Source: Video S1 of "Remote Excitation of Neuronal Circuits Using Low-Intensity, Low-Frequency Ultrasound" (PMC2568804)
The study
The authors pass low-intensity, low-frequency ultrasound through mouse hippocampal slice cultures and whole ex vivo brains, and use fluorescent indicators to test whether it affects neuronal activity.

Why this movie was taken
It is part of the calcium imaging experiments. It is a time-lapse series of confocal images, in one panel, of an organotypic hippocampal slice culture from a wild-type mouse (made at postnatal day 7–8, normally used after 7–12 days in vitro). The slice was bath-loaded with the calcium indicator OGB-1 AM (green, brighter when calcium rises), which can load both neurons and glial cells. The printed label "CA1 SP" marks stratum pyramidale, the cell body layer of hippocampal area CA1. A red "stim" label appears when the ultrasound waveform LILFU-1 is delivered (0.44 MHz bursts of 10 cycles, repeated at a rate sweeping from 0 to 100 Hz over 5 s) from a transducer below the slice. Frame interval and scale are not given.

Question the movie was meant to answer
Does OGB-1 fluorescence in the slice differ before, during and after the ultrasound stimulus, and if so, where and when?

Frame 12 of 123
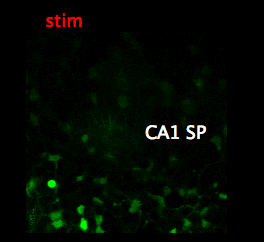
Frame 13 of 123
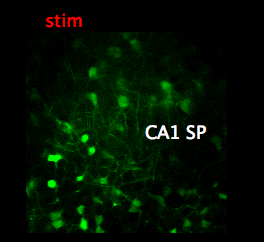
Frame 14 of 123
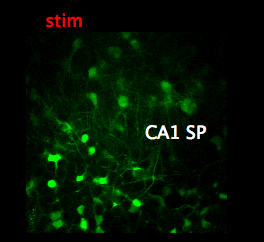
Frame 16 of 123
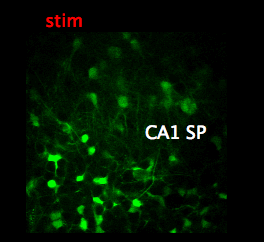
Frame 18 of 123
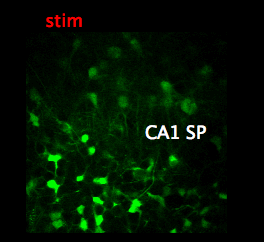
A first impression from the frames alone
The population calcium event starts in neuropil at two foci, one frame before the stimulus label, and only then ignites somata. Seen: both patches brighten faintly in frame 11 (unlabelled) and more in frame 12, with thread-like processes, while most somata are still dim; in frame 13 many somata and apical-dendrite-like processes jump. Known: in recurrent networks, a local build-up of synaptic and dendritic activity can precede a population burst. Inference: either the label lags the ultrasound, or a spontaneous burst was already building and ultrasound coincided with it or accelerated it. A neuropil-first onset would fit presynaptic or dendritic entry better than direct excitation of somata.

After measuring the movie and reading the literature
Calcium burst starts in two neuropil patches
In one recording of one brain slice, a calcium flash linked to ultrasound first appears as two glowing patches of fine processes about one second before most cell bodies light up, but whether the patches came before the ultrasound itself cannot be settled, because the printed stimulus label may be late.

What could not be tested comes first: there is one calcium movie, one trial, no sham, no trigger record and no glial channel, so cause and mechanism are open.

What is seen is firm. In frame 11, before the label, 18 of 58 neuropil tiles near two foci are already up, against 0 of 134 tiles elsewhere and 0 of 39 responding soma-like regions; in frame 12 it is 52, 6 and 7, and in frame 13 58, 114 and 31. Drift, noise and leakage from later frames do not explain it. Inside the foci, 6 of 6 somata lag the tissue around them in frame 11, and 5 of 6 in frame 12, the latter not significant. Two compact objects break the order in frame 12, one of them 72 px from either focus. So neuropil leads most somata, not all.

Whether this precedes the ultrasound is unsettled. Four of six digitised Fig. 3A traces fit this recording, and their clock puts the paper's arrow near frame 10, before the rise. The time bar gives 0.56 s per frame, making the label 5 s long, as the stimulus was. I favour a late label at about 55%. Against it, late frames alone allow 7.3-11.9; one poorly matched trace gave 13.2; and the figure traces may be smoothed. Fig. S1 shows the microscope's TTL driving the pulse generator, so the true frame was knowable, but the paper does not give it. A spontaneous burst stays at about 30%, although no other population event occurs in the movie. Video S2 rises only after its label, with another indicator.

The source tissue is also unsettled. Focus 1 overlaps structures that stay bright, and persistent pixels are ahead, which hints at astrocytes, but transient pixels respond early too. Deeper cells may add haze, above all in focus 2, whose texture does not exceed the null. Thin processes can be faster than somata; three later single-cell events showed no clear ring lead. Dendritic or presynaptic entry is therefore not shown.

The paper shows somatic, glial and bouton responses, not foci or order, in the parts I read and viewed. The nearest opened work is neuropil leading somata in striatum (PMC6338468); cultured neurons respond to ultrasound with little need of synapses (PMC8789820), which speaks against a required synaptic start. Nine searches found no ultrasound response seeded at neuropil foci. It is a hypothesis from one event.

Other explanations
1. Spontaneous burst already building, ultrasound coincident or accelerating (about 30%). For: the rise precedes the label; one trial, about 6 s of baseline, no sham; single cells fire again later with no label. Against: 0 other population events in 123 frames; Fig. 3A arrow earlier than the label.
2. Astrocyte territory as source of focus 1 (about 25%; overlaps with others). For: overlap with branched, non-decaying structures; longest-lasting pixels are further along in frame 12 (56% against 41% of peak; focus 2 39% against 17%); (109,156) never decays. Against: transient pixels are also at 41%; joint texture weights favour the fast structure (0.68 against 0.31). No sulforhodamine channel.
3. Out-of-focus light from deeper somata as a main part (about 20%). For: diffuse patches; in focus 2 frame-12 texture is within the null (0.07 fast, 0.23 late; null up to 0.14 and 0.27). Against: in focus 1 it is 0.34 and 0.60, null at most 0.14.
4. Thin processes simply change calcium faster than somata: not excluded at 0.56 s per frame. In three later single-cell events the ring did not clearly lead (two no lead, one unclear), so a ring lead is not automatic in this movie.
5. Codec, drift or blending (under 3%): checks.

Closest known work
PMC6338468 (opened), nearest: striatal cholinergic interneurons in freely moving mice; neuropil calcium rises about 2 s before somata. Same: neuropil leads somata, and input first is one proposed reading. Differs: spontaneous, field-wide, another region and indicator, no ultrasound. What is left as new: two discrete foci in a CA1 slice during an ultrasound trial, seen once.
PMC8789820 (opened): ultrasound on cultured cortical neurons gives a calcium build-up, about 200 ms delay, little affected by synaptic blockers. Same: delayed, building response. Differs: dissociated cells, no foci; speaks for cell-autonomous excitation, against a required synaptic start.
PMC11004293 (abstract only): ultrasound acting through astrocytes in hippocampal culture; suppression, no onset map.
PMC3776195 (abstract only): subicular cells fire before hippocampal ripples; somata, no ultrasound.
Oh et al., astrocytic TRPA1: seen only as a citation in PMC8789820; not opened.

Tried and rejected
Noise, drift, blending and compression leak: rejected. Texture regression for dendrite-like against glia-like structure: ambiguous. Video S2 as timing control: different indicator. Fig. 3A: six traces were digitised; the r4 neuron matched poorly (r 0.87, arrow at 13.2) and r2 glia was not unique (arrow at 10.6), so the shared-clock fit uses four of six, a selection that favours the late-label reading. Later single-cell events as a control for ring lead: no clear lead, three events only.

